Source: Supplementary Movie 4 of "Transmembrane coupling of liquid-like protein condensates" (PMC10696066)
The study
The authors build cell-free, freestanding planar lipid membranes across the holes of an electron microscopy grid, add purified proteins that can phase separate into liquid-like condensates, and film how the proteins arrange themselves on the membrane. Spacers under the grid let protein reach both faces of the membrane.

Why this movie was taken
It belongs to the experiments in which protein can bind both faces at once, and follows protein regions that meet. The protein is the his-tagged RGG domain of LAF-1 (1 µM), labelled with Atto 488 (green) and held on the membrane by nickel-carrying lipids. Brighter green means more protein; both faces contribute to the signal. The membrane is DOPC with DGS-Ni-NTA (25 mol% in the movie legend, 15 mol% in the matching figure legend) and 0.5 mol% Texas Red-DHPE, which is not shown here. Buffer has 100 mM NaCl. Single panel, fluorescence confocal, 11 frames, clock 0 to 20 s (about 2 s apart if evenly spaced). Scale bar 2 µm.

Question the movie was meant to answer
When separate protein regions meet on a membrane with protein on both faces, what happens to their shape, size and brightness?

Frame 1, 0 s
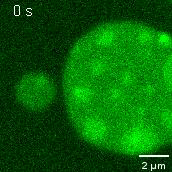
The LAF-1 RGG domain has condensed into protein-rich regions on a freestanding lipid bilayer. RGG is a disordered, arginine- and glycine-rich chain, and its many weak contacts, between charged and aromatic residues among others, are known to drive liquid-like phase separation. Here its his-tag binds nickel lipids, which diffuse in the fluid DOPC membrane, so the protein can gather in two dimensions while remaining tethered. Both faces are exposed to protein, so each leaflet can carry its own condensed layer, and the Atto 488 signal sums the two. The experiment asks whether regions that meet fuse, as on a single face, or whether opposite faces allow another outcome, such as overlap.

The protein now shows roughly three levels: a dim, protein-poor surround, intermediate regions and brighter patches. A round region about 2.7 µm across lies less than 1 µm from a much larger one, roughly 9 µm tall. Their smooth, curved borders suggest line tension acting on a fluid phase. The large region holds many brighter patches, which are probably places where condensed protein lies on both faces, with the intermediate level being one face. Thicker protein or droplets resting on the membrane could also explain them; one frame cannot separate these, nor show fluidity directly.

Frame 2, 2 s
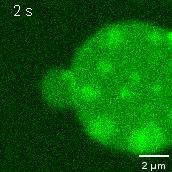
The small RGG region has met the large one, and the two now touch or partly overlap while both outlines remain recognisable. It travelled about 1.6 µm in 2 s, while the large region and its patches shifted about 0.5 µm the same way, so roughly 1 µm of the approach is relative motion. Since the gap was only about 0.5 µm, that is enough for a shallow overlap. Such mobility fits protein tethered to fluid lipids; diffusion, membrane flow or both could drive it.

The small region still bulges outward as a rounded, dimmer lobe, with notches where the outlines meet. If both were fluid layers on the same face, line tension should widen the junction and pull the lobe in. If they lie on opposite faces, they could slide over each other, and their signals would add in the overlap. The junction is brighter than the lobe and slightly brighter than the plain part of the large region too, which hints at overlap. The small region already had a slightly brighter spot near one side of it, but the extra signal spreads beyond that spot. Early fusion remains possible.

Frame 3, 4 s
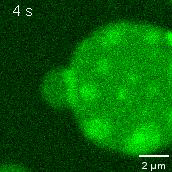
The small RGG region is now most likely sliding across the large one on the opposite face. A bright band about 0.7 µm wide and 2 µm long fills the zone where their outlines cross, reaching roughly the level of the patches inside the large region. The large region and most of its patches moved about 0.1–0.3 µm toward the lobe, whose outer edge barely moved, so the overlap deepened.

Two layers separated by the bilayer would add their signals in just this way, with each keeping its own boundary. Above the protein-poor surround, the band's signal is close to the lobe's plus the large region's, as simple addition predicts. Fusion on one face should instead even out the protein and widen the neck, yet the lobe stays rounded, dim and notched. This strengthens the overlap reading and the idea that the older patches are also two-sided, although protein piling up at the contact is not excluded. The lobe is dimmer than the large region, so its layer probably holds less protein. Another protein-rich region has entered the field at its edge, showing that movement is not limited to this pair.

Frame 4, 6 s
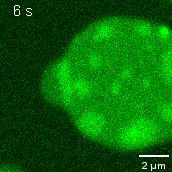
The large RGG region keeps advancing over the small one, so the two-sided overlap is probably deepening, and the overlap band has now met the nearest older patch. A bridge about 0.6–0.7 µm wide, nearly as bright as the patches, spans the gap that separated them 2 s earlier. If both lie on the face opposite the large layer, this is probably the onset of fusion within that face, although the joint outline is still deeply waisted and blur could hide a very thin gap.

The large region and its patches moved together by about 0.6 µm with little change in their spacing, while the lobe's outer edge shifted only about 0.1 µm in the direction of approach. The exposed, dimmer part of the lobe shrank from roughly 1.4 to 1.1 µm, and the bright band moved along with the large region's leading edge.

The lobe hardly moved in that direction, so a drift shared by the whole membrane cannot explain the approach. The small layer seems to slip across the bilayer instead of being pushed ahead. The patches' joint motion suggests that they are carried with the large layer, by flow or by coupling between the faces.

The notches are shallower, as either deeper overlap or early fusion of the lobe would make them. The persistent difference in brightness between lobe and band favours overlap.

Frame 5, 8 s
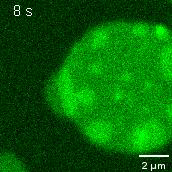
The large RGG region now turns as well as drifts, carrying the overlap zone with it. Its patches near the lobe moved about 0.5–0.8 µm along the boundary, while those on the lower margin swung inward and those along the opposite margin shifted 0.2–0.5 µm with a component the other way, roughly a 7° rotation. The lobe and bright band followed by about 0.5–0.7 µm, so the two layers are probably coupled by drag through the bilayer or carried by a swirling membrane flow. The newly entered region moved differently, arguing against one rigid motion of the whole membrane.

Overlap still deepens: the exposed lobe narrowed from about 1.1 to 0.9 µm and remains dim beside the sharply brighter band, which fits opposite-face layers better than mixing.

The bridge between the band and the older patch has lasted through this turn and widened slightly, to about 0.8 µm. That is what fusing liquid layers on one face would do, since line tension opens a neck. A clear waist remains, so coalescence has begun at most.

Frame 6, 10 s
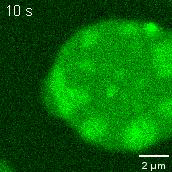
The large RGG region has slid further over the small one, so the two layers are still most likely on opposite faces. Its patches moved about 0.4–0.7 µm toward the lobe, while the lobe's outer edge moved only about 0.2 µm the same way. The exposed crescent therefore narrowed from roughly 0.9 to 0.6 µm. It remains much dimmer than the neighbouring band, which a shared, mixing layer would not easily sustain, although the outer notches have become shallow.

The overlap band and the adjacent patch are now joined more broadly, and the waist between them has partly filled. This looks like early coalescence: if both lie on the face opposite the large layer, their protein can mix and line tension should widen the neck. The combined outline is still indented, so relaxation is incomplete.

Rotation seems to have slowed to a few degrees, with translation dominating. The separate region is leaving the field in broadly the same direction, so shared membrane flow probably contributes, but the lagging lobe shows that slip between the layers continues.

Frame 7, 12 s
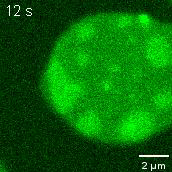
The overlap zone and its neighbouring patch have now most likely coalesced, because the waist between them has filled and one continuous bright area about 3.4 µm long remains. Its inner side is a broad, blunt bulge, while its outer side still follows the large RGG region's margin. That shape fits protein fusing on the face opposite the large layer, with line tension smoothing the joint outline. The merged area is about as bright as the other large patches, as expected if layers fuse sideways and the signal stays at two faces' worth. Nearby patches that have not touched it remain separate.

The large region moved about 0.5–0.8 µm, its patches on nearly parallel paths, so rotation was slight. The lobe's outer edge shifted only about 0.1–0.2 µm, and its exposed crescent thinned from roughly 0.6 to 0.4 µm. The crescent stays dim, so slip between faces probably continues, although blur makes so thin a rim harder to judge.

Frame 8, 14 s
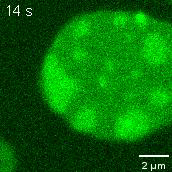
The large RGG region has now almost completely covered the small one, so protein that began as a separate region appears to share its footprint from the opposite face. The large region's leading margin and most of its patches advanced about 0.2–0.4 µm together, while the lobe's outer edge barely moved. The dim crescent shrank from roughly 0.4 µm to a rim too thin to separate from blur. The two layers' borders therefore nearly coincide here; whether they will stay aligned or slide past each other is not yet clear.

The coalesced bright area keeps its inward bulge, but its inner outline looks somewhat smoother, as line tension in a fluid layer would produce. Its brightness still resembles that of the other large patches, fitting two layers' worth of signal. The neighbouring patch along the margin remains separate.

A protein-rich region at the field edge, probably the one that had been leaving, has come back into view by more than 1 µm, moving partly toward the large one. Motion shared by the whole membrane cannot explain both paths.

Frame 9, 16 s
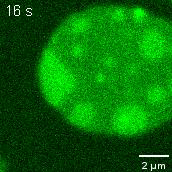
The two RGG layers now seem to move as a pair, with their borders nearly coincident beside the coalesced area. The shared outer margin there advanced about 0.2–0.3 µm, close to the 0.3–0.4 µm moved by most patches, whereas the lobe's edge had lagged until now. No dim crescent reappears, so the layers have not visibly slid past each other. Aligned edges may be favoured by coupling across the bilayer, for example through membrane bending or lipid enrichment, but one interval cannot separate this from shared flow.

The coalesced area looks slightly shorter and wider, with a smoother inner outline, as line tension in a fluid layer would produce, though the change is close to the blur. It stays about as bright as other large patches, and the neighbouring patch remains separate.

The region that entered at 14 s has receded by roughly 1 µm, so its partial approach did not continue; it still moves independently of the large region.

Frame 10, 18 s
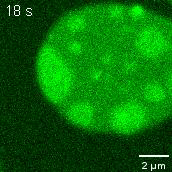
The paired RGG layers keep moving together, and the coalesced area is relaxing toward a smooth, half-oval shape against the shared margin. Its inner side, a blunt corner at 16 s, is now a more even convex curve, while its length is little changed. Protein flowing within the layer under line tension would round the inner border in this way. The outer border stays flush with the large region's edge, which holds the area short of a full circle.

The area moved about 0.3 µm, mostly along the margin, with its outer and inner borders advancing outward by only about 0.1 µm. Most patches moved 0.2–0.3 µm, and no dim crescent has returned. This second interval of joint motion supports aligned, coupled edges, though shared flow could still produce it.

The area remains about as bright as other large patches, fitting two-sided protein without extra thickening. The neighbouring patch moved only about 0.1 µm and is still separate. The region last seen at the field edge has nearly gone from view, without meeting the pair.

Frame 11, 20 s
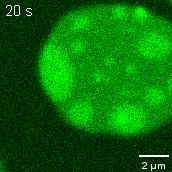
The paired RGG layers have reversed course and move back together with a slight turn, and the coalesced area keeps its rounded half-oval shape. Its outer margin and inner border both retreated about 0.2 µm, toward the large region's interior. Patches on the side farthest from the lower margin moved back 0.2–0.3 µm, while those along the lower margin moved 0.1 µm or less, which amounts to roughly 2–3° of rotation. No dim crescent returned, so the two borders stayed aligned for a third interval and through a change of direction. Coupling across the bilayer would hold them together in this way. Shared flow could too, because the region at the field edge also slips slightly back into view.

The coalesced area's shape changed little, so line tension has probably nearly finished rounding it within the limit set by the shared margin. Its neighbour remains separate across a narrow gap.

Overall, the small region overlapped the large one, its dim lobe disappeared, and it ended as a bright patch no brighter than the brightest of the other large patches. Addition of signal from opposite faces, with fusion within one face, explains this best, though without a view of each face it remains an inference.

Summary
The LAF-1 RGG domain is tethered by its his-tag to diffusing nickel lipids, so it can condense into fluid-like, protein-rich layers on a lipid bilayer. Because both faces are exposed to protein, layers on opposite leaflets can cross without mixing, and their Atto 488 signals add.

At 0 s, a small, dimmer region lay beside a large one that already held brighter patches. They met at 2 s. From 4 to 10 s, a bright overlap band widened as the large region advanced and, between 6 and 8 s, turned by about 7°, while the small region's exposed lobe shrank but stayed dim. This is best explained by layers slipping across opposite faces.

The band joined a neighbouring patch through a bright bridge at 6 s; the bridge widened through 8 and 10 s, and one continuous area formed by 12 s, probably by fusion within one face. The lobe had almost disappeared by 14 s. From 14 to 20 s the borders moved together, outward until 18 s and then back, while the merged area rounded, probably under line tension.

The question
The movie answers this partly. When the small region met the large one, they kept separate outlines and overlapped (2–10 s), with extra brightness only where they crossed. Above the surround, the mature bright area's signal (about 165 display units) matches the small region's (about 72) plus the large region's (about 96), as two stacked layers should if the display is roughly linear. When the overlap zone met an existing patch, they merged into a larger, rounder area of similar brightness (6–20 s), without further stacking. The final patch covers roughly 6–7 µm², close to the small region (5–6 µm²) plus the old patch (about 1 µm²), so footprint was roughly conserved. In a companion movie of fusion on one face, regions that met instead joined into one rounded outline at an unchanged base level. This favours overlap between faces and fusion within a face. The faces were not resolved, so leaflet assignment remains inferred, and only one encounter of each kind was followed here.

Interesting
First, the small layer's edge stopped at the large layer's margin and moved with it from 14 to 20 s, even when the pair reversed direction. Protein on one face may favour protein opposite, through bending or lipid coupling; lipid domains in the two leaflets are commonly found aligned (PMC7198703). Confidence is moderate, since shared flow could also carry both edges. A companion movie, in which small dim regions slid into a larger one and ended within its outline, agrees. Labelling each face with a different dye and tracking many pairs would test it.

Second, the isolated small region was about a quarter dimmer than the large region's one-layer level, and the companion movie's small regions were dimmer still. The two faces may hold different protein densities, perhaps from unequal protein or nickel-lipid supply. I am fairly sure of the difference but not its cause. Calibrated intensities, with protein added to one face at a time, would test it.

Third, a compact spot at the large region's margin was brighter than the two-layer patches and stayed there despite drift and rotation, though it was partly out of view at 2–4 s. It could be a three-dimensional droplet or a small, denser two-sided patch held at the boundary. Its persistence is clear, but its identity is uncertain. Confocal z-stacks, the Texas Red lipid channel and photobleaching recovery could distinguish these.

